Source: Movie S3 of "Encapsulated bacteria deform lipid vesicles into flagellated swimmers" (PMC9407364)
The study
The authors enclose live, motile Escherichia coli in giant vesicles made of the lipid POPC, soften the vesicles by letting water evaporate from the outer solution, and study how the bacteria and the membrane affect each other. The strain (AD83, cheY deleted) swims smoothly without tumbling and carries an eGFP plasmid.

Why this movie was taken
Most membrane tubes in the study are thin; this one is an example of a rarer, thicker tube (diameter about 1 µm) with a bacterium enclosed in it. It is a single panel, in grey levels that look like phase contrast: the dark rod is the cell body and the grey line is the membrane tube. No fluorescence is shown, and flagella are not labelled. Playback is slowed 40x. High-magnification movies in the study were recorded at 400 frames per second, which probably applies here; no clock is printed. Scale bar 5 µm.

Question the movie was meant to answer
What, if anything, happens to the shape and position of a thicker membrane tube over time when it holds a live bacterium, and where along the tube?

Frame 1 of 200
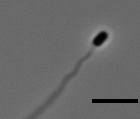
The system is a single live E. coli wrapped in a tube of POPC membrane. Motors driven by the proton flow across its inner membrane turn long helical flagella, which normally bundle behind the body and push it forward while the body counter-rotates. Without CheY-P the motors hardly ever reverse, so this cheY mutant should push steadily without tumbling. Water loss from outside the vesicle has left spare membrane area, so a swimmer can draw out a tube against tension and bending stiffness. The fluid bilayer lies between flagella and outer water, so a bundle turning inside a smooth cylinder should gain little thrust from the outside; the movie tests whether a thicker tube stays passive or is reshaped, and where.

Here the cell, about 2 µm long, occupies the tube's tip, with the membrane presumably tight around it, and the tube trails back, probably to a mother vesicle out of view. The tube is already uneven in shape: for roughly 5 µm behind the cell it undulates, with bends repeating about every 2–2.5 µm, then runs on without short bends but in a gentle bow, as a slack tube would. That spacing resembles the helical pitch of E. coli flagella, about 2.5 µm (PMC11539103), so unseen flagella are probably pressing on the wall there. Thermal bending or a static buckle could look the same in one frame; a travelling wave would separate them.

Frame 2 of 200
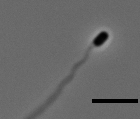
The tube is being actively deformed, most likely by a flagellar bundle turning inside it and pressing its helical shape into the membrane. Between these two frames the bends behind the cell changed place but kept their spacing of about 2.3 µm. Each lies roughly 0.7–0.9 µm farther from the cell, about a third of a wavelength, and a new bend has appeared just behind the cell. This rules out a static buckle and makes random thermal bending less likely.

If frames are 2.5 ms apart, that shift implies about 130 turns per second, within the range known for E. coli bundles. A backward wave is what a pushing bundle should make, but a two-thirds shift toward the cell would look the same, so direction needs more frames.

The straighter distal tube changed little, which fits a drive confined near the cell. The body shifted by less than 0.1 µm, which could be wobble, so propulsion is not yet shown.

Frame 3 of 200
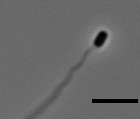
The wave in the tube has continued in the same apparent direction, as expected if a steadily turning bundle is driving it. The two clearest bends behind the cell each lie another 0.5–0.7 µm farther from it, about a quarter of a wavelength. A second step of similar size and sign fits this smooth-swimming strain and further weakens random thermal bending. Equal steps cannot by themselves exclude a wave running toward the cell, but that would need roughly 300 turns per second at 400 frames per second, against about 100 for the backward reading, which is more usual for a loaded E. coli bundle.

The cell body swung about 12° while its centre stayed within 0.1 µm, so it pivoted without measurable advance. This is probably wobble, as the off-axis bundle and counter-rotating body balance torque. The bends fade a few micrometres behind the cell and the distal tube barely moves, so the deformation remains local.

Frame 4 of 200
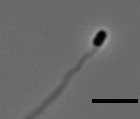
The flagellar bundle, inferred from the shape it presses into the membrane, appears to have turned by roughly another quarter revolution. The bends behind the cell again lie farther from it, by about 0.5–0.6 µm, and the tube's base has swung to the other side of the rear pole. This third, nearly equal step matches a steady motor drive at about 100 turns per second if frames are 2.5 ms apart. The three steps together make a little under one wavelength, so the next frame or so should bring back roughly the first shape.

Because the membrane itself now carries the wave, the tube can push on the outer water, which a smooth cylinder could hardly do. Whether this yields net thrust is still open: the body shifted only about 0.1 µm, mostly sideways and with little rotation, probably wobble. The wave does not simply weaken from the cell backward. The tube sways at its base and again, at least as strongly, 3–4 µm behind the rear pole, and only beyond that smooths out, where the bundle probably ends and the membrane follows passively.

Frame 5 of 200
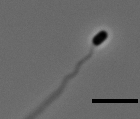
The flagellar bundle, still inferred from the membrane it bends, has probably turned about another quarter revolution. The bends behind the cell lie roughly 0.4–0.8 µm farther back on average, and a new bend has appeared just behind the rear pole. The four steps now total about one wavelength, suggesting one turn in about four frames, or 10 ms at 400 frames per second, if the wave runs backward.

The cell body swung about 13° as the tube's base shifted to the opposite side of the rear pole. Its centre stayed within about 0.1 µm, so the bundle is wobbling the cell without measurable advance. Body and bundle probably exchange torque through the flexible flagellar hooks, while tube tension may be holding back any thrust.

A weak bend is now visible about 6 µm behind the cell, slightly beyond the earlier estimate of 5 µm. The wave therefore reaches farther, through bundle length or passive bending, but the tube beyond stays nearly straight.

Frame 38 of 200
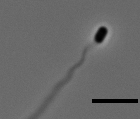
The bacterium is still driving a travelling wave through its tube, and it now shows a small net advance. Its centre lies about 0.3 µm farther along the tube's axis, several times the jitter between neighbouring frames. At 400 frames per second that is roughly 4 µm/s, well below typical free E. coli swimming and too slow to have shown in the first frames. Thrust from the membrane wave on the outer water is the likely cause, but the cell has also slipped about 0.2 µm sideways, so drift could contribute.

The distal tube has meanwhile lost most of its bow: its middle moved sideways with the cell by about 0.2 µm while the part farthest away moved slightly the other way. Pulling from the cell or thermal motion of a slack tube could straighten it.

Bends still move away from the cell, mostly by about 0.3–0.6 µm per frame around this point. Over the whole interval a cycle takes about 4.3 frames, or 93 turns per second. The body swings by 15–30° within a cycle, at the same rate as the tube wave, so the bundle rather than the slower body counter-rotation probably drives most of that swing. The wave still fades distally, so this thicker tube sustains a local, steady drive.

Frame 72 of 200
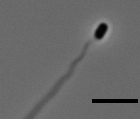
The bacterium keeps advancing while its flagellar bundle drives the tube wave. Averaged over full cycles, the cell lies another 0.3 µm or so along the tube axis, again about 4 µm/s at 400 frames per second. A similar gain in two successive intervals fits steady propulsion by the membrane wave, probably slowed by drag and tension as the tube is pulled along or lengthened. Cell and distal tube have also moved sideways together by roughly 0.2–0.4 µm, so drift or reorientation of the whole tube still contributes.

The bends still travel backward, now in uneven steps of about 0.3–0.7 µm, and a cycle averages about 4.2 frames, or 94 turns per second, so the drive has not slowed. The body's swing varies from about 12° to 31° from one cycle to the next. The tube looks narrower just behind the cell than farther back. The membrane there probably fits the bundle more closely and takes its helical shape, while the wider distal part bends little, although the phase halo blurs the edge nearest the cell.

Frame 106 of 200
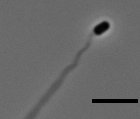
The bacterium keeps up its steady flagellar drive, and the tube tip moves forward at much the same rate: over full cycles the cell lies another 0.3 µm or so along the tube axis, about 3–4 µm/s at 400 frames per second. A third similar gain favours sustained propulsion over chance displacement.

The sideways motion is now a slight tilt of the tube rather than a shared drift. The cell and the tube behind it have shifted by about 0.2 µm, while the most distal part in view has stayed almost in place, turning the tube by two or three degrees.

The body's swing is about 30° in this cycle, but smaller and larger swings have alternated throughout the interval, between about 13° and 32°, so the wobble has not grown. A second, slower wobble adds to the main one, repeating about every 8–9 frames, or near 50 times per second. It may be the body's own counter-rotation, which must balance the bundle's torque, though nothing on the cell surface shows its roll. The bends still travel backward, repeat in about 4.4 frames (90 turns per second) and fade some 6 µm behind the cell, so the wider distal membrane remains largely passive.

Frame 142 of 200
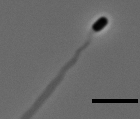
The bacterium is still driving its tube wave, but its movement has turned more sideways. The cell has gained only about 0.15–0.2 µm along the axis, near 2 µm/s at 400 frames per second and about half the earlier rate, while it moved about 0.35 µm sideways. Its overall displacement is much the same as before, so the cell has veered rather than stopped. The distal tube shifted the same way by 0.2–0.3 µm, so most of this is the tube sliding sideways as a whole, by drift or by swinging about an unseen attachment. On the way the distal tube bowed again slightly and then nearly straightened, which fits a slack membrane.

The body's swing is about 15° in this cycle but has ranged from 10° to over 30° within the interval, as the fast and slower wobbles add or cancel. Bends still travel backward in uneven steps of 0.4–0.7 µm. The cycle averages about 4.6 frames, or 87 turns per second, a little slower than the 93–94 of the early intervals; a rising load on the motors or a falling proton-motive force could cause this, and the movie reports neither. The wave stays in the narrow membrane behind the cell, while the wider distal tube remains nearly straight.

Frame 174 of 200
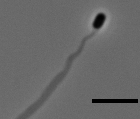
The bacterium still drives the wave and edges forward, and the tube has settled into a gentle arc on a slower scale. The cell moved about 0.3 µm sideways and the most distal part in view shifted 0.2–0.3 µm the same way, while the stretch between them stayed within about 0.1 µm. The curve persists while the bends behind the cell complete most of a cycle, so the bundle's rotation does not shape this stretch directly; drift, thermal bending of a slack tube, or thrust and drag passed along it could. The distal bow is about as deep as in the first frames, so the slack tube has bent again rather than for the first time.

The cell has advanced about 0.2 µm along the axis, between 2 and 3 µm/s at 400 frames per second, so forward progress is smaller than its lateral motion. Its swing is large, 17–40° and typically near 28°.

Bends still run backward, in uneven steps of roughly 0.3–0.6 µm. Averaged over the interval a cycle takes about 4.9 frames, or 82 turns per second, some 12% below the early rate. Tube and body slowed together, so the motors probably turned a little more slowly, perhaps under a greater load.

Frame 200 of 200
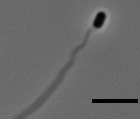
The flagellar bundle is still driving the tube wave, while the cell's net advance has become very small. The bends still run backward in uneven steps of about 0.4–0.7 µm. Over the interval a cycle takes about 4.6 frames, or 87 turns per second at 400 frames per second: the drive has partly recovered from its slower spell but not to the early 93–94. The body swings 20–25° in this cycle, mostly in the last frame, and 14–36° over the interval, so the strong wobble continues.

The cell gained only about 0.1 µm forward and as much sideways, bringing its totals to roughly 1.4 µm each way, or about 3 µm/s along the axis. As the wave keeps going while the advance fades, the motors alone do not set the speed; tension or drag on the tube probably matters too. The distal tube's end shifts about 0.2–0.3 µm farther and its bow becomes the deepest of the movie, suggesting a slack membrane bent by drift, thermal motion or passed-on forces.

Overall, the enclosed bacterium makes the narrow tube behind it into a travelling wave that probably propels it, while the wider distal membrane mostly follows. Flagella were not seen, so their role remains inferred.

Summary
A live E. coli at the tip of a POPC tube keeps the membrane behind it in wave motion, most likely because its unseen flagellar bundle turns inside and presses its helical shape into the bilayer. Times assume 400 frames per second, so the movie lasts about 0.5 s. Bends about 2.4 µm apart appear behind the rear pole, shift away from the cell and fade about 6 µm back. The sway is strong at the tube's base and again 3–4 µm behind the rear pole. The wave makes about 44 turns in the movie, averaging 4.5 frames (11 ms) each, or 89 turns per second: 93–94 early, about 82 between 0.35 and 0.43 s, then 87. The body swings in step with the wave throughout, so the drive weakens slightly but does not stop. The cell creeps forward by about 1.4 µm, near 4 µm/s in the first half, about 2 µm/s in the second and least in the last 0.06 s. It moves sideways by a similar amount. The distal tube carries little of the fast wave; it is bowed at first, straightens by about 0.1 s, and is bowed most deeply at the end.

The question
The thicker tube does not stay passive. Its shape changes continually as a travelling wave in the first 5–6 µm behind the bacterium, while the wider membrane beyond shows mainly slow sideways drift and bending. Frames 1–5 show the wave and its confinement; frames 38, 142 and 200 show it persisting. The movie answers this part clearly, although the backward direction rests partly on plausible motor speed (E. coli bundles turn at about 100 per second, PMC3917375), because frames are few per turn. Position is answered partly: frames 1, 38, 142 and 200 and the kymograph show net displacement, but sideways motion of cell and tube means propulsion by the wave is probable rather than proven. The movie has no non-motile control.

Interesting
The tube looks narrower behind the cell than farther back, with apparent width rising from about 0.4 to 0.7 µm. The membrane may fit tightly around the bundle and widen where it ends, which would explain where the wave fades. I am moderately sure of the narrowing, since halo and resolution affect apparent width; labelling flagella and membrane together would test the cause.

The cell advances only about 0.03 µm per turn, one or two per cent of the wavelength, whereas free E. coli typically gain nearer a tenth. In the second half forward speed roughly halves while the wave slows by less than a tenth, so load on the tube or a change of heading matters more than motor speed. Drag, tension or weak coupling through the fluid bilayer could explain the low gain. The value is fairly secure if the frame rate is right; its cause is not. Varying tension and tube width would help.

The body's swing varies from about 10° to 40° because a second wobble, repeating every 8–9 frames (near 48 per second), adds to the main one. It is not a multiple of the wave rate, and another cell of the study, in a thinner tube, shows a similar pair, so sampling of the main cycle alone is an unlikely explanation. Counter-rotation of the body is a reasonable guess, though faster than the roughly 10 per second seen in trapped free cells (PMC3917375). My confidence is good that it exists and low about its cause; marking the cell surface and recording above 1,000 frames per second would test it.

